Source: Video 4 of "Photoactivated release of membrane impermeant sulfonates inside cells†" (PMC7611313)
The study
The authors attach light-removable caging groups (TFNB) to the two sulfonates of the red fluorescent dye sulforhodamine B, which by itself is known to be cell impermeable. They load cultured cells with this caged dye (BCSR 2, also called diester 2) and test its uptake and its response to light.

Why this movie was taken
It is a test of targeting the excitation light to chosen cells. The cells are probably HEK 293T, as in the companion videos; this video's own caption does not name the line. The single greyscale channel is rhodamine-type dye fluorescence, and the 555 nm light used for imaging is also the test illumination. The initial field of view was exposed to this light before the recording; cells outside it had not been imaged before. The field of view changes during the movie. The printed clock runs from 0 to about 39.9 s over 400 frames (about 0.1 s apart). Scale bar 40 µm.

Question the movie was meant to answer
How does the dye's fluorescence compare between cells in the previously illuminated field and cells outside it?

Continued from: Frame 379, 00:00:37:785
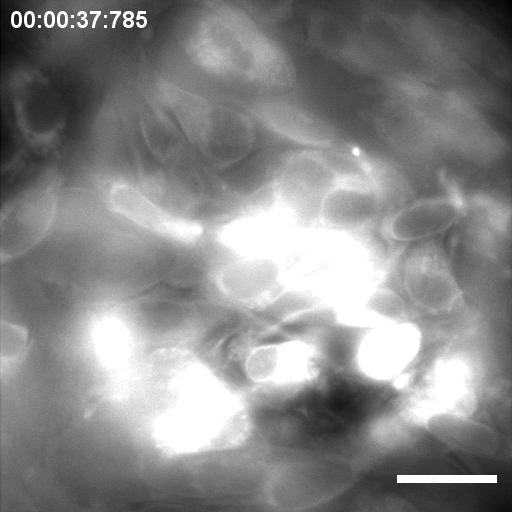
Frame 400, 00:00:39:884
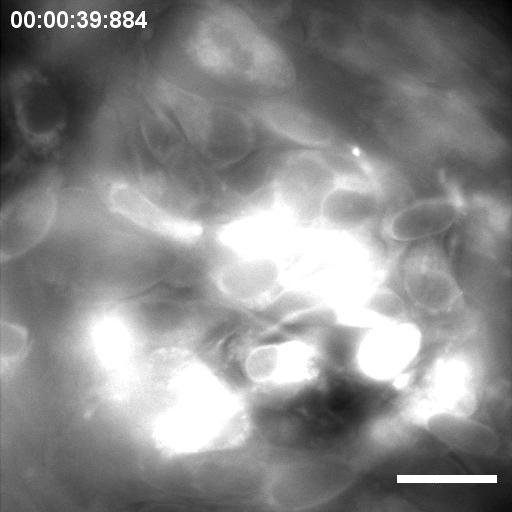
The pre-exposed cells end the recording with their dye still in place and no visible bleaching or leakage over the last 2.1 s. Unsaturated cells and nuclear rims gain only about 0.6%, the same slow rise as before, and the gap stays dark. The broad cell's dim nucleus stands out slightly better as other edges soften, probably a small focus drift.

Most of these cells have now been under 555 nm light for about 16 s since the view returned. The faint cell with the dark nucleus, at the margin and probably outside the field first shown, has stayed faint and rises little faster than its neighbours. It may hold little dye, but weak edge illumination would slow uncaging there and haze hides small changes, so a caged reserve cannot be excluded.

Overall, pre-exposed cells are generally much brighter than those beyond their field in several directions. The dim cells also brightened several times faster, by about 1 to 2% per second against about 0.3%, including side by side in one view. Together these support light-driven uncaging confined mainly to illuminated cells, with restored sulfonates a likely reason the dye stays. No dim cell was lit long enough here to become bright, and uneven loading and edge illumination still shape the contrast.

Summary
BCSR 2 hides both sulfonates of sulforhodamine B under TFNB esters so that the dye can enter cells. Light should remove the cages, and the restored charges should then hold the dye inside. Cells exposed before the recording held strong signal in cytoplasm and around dim nuclei at 0–3.5 s, on returning at about 14.0–14.9 s, and from about 24 s to the end at 39.9 s, with no obvious bleaching or gross leakage. When the view was still they rose by only about 0.3% per second (up to 0.7% where less-exposed neighbours shared the view). Cells beyond their field were mostly much dimmer: on one flank at about 6.4–7.6 s, on the probable opposite flank near 12.0 s, on a third side at 15.8–17.1 s and on a probable fourth at 21.1–22.9 s. On the last three of these sides the dim cells brightened by about 1.6–2.1% per second during the still moments, too little to see by eye but several times faster than pre-exposed cells. The large brightness changes came from different cells entering. From about 25.5 s, refocusing showed bright cells at several depths. Retention fits trapping, but membrane-bound dye could look the same.

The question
Cells in the previously illuminated field are generally much more fluorescent than cells outside it. Strong signal with saturated clusters appears at 0, 14.0–14.9 and 24.7 s, against resolved dim cells near 7.2, 12.0, 15.8–17.1 and 21.1–22.9 s. At 17.8–19.6 s both sides of the probable boundary share one view, and from 18.0 to 19.1 s the dim side rises by about 1.0% per second against 0.3% on the exposed side, so altered camera or lamp settings cannot explain the difference. Companion Video 3 supplies the missing history: nearly this same field began about as dim as the flanks do here, rose at first by about 1.5% per second and became at least 2.2-fold brighter in 109 s, while still rising by about 0.3% per second. The comparison is clear, and light-driven uncaging is well supported as its main cause. Saturation still prevents measuring the full ratio, edge illumination is uneven and loading varies. No dim cell is followed to full brightness here. Intermediate cells near the boundary suggest some light spilled past it.

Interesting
1. Many nuclei stay dim inside bright, rimmed cytoplasm (0 and 39.9 s). A small free dye should pass nuclear pores; other sulfonated dyes released from masked precursors by enzymes spread evenly through the cell, whereas lipophilic, uncharged ones stained membranes and stayed out of the nucleus (PMC9305936). Much of the dye here may therefore be only partly uncaged, bound to membranes or proteins, or held in vesicles. The pattern is clear; the cause is uncertain. Confocal imaging with organelle markers, plus photobleaching recovery, would test it.

2. Faint cells remain beside saturated ones. One with a dark nucleus beside the gap also stays faint through all of Video 3, so lack of light does not explain it; unequal uptake, efflux or ester hydrolysis could, and there is little rapid dye transfer between such neighbours. A second faint cell, at the margin late in the movie, lies outside the first view and may simply have had less light. I am fairly sure of the heterogeneity, not its cause. Uncaging single cells, with efflux or gap-junction inhibitors and a loading control, would help.

3. Some of the brightest cells are rounded, and several small ones carry dye as a cap beside the nucleus. They may be thick, dividing or damaged cells, with more protein or membrane binding the dye. This is a guess; viability, DNA and Golgi or lysosome markers would separate these possibilities.

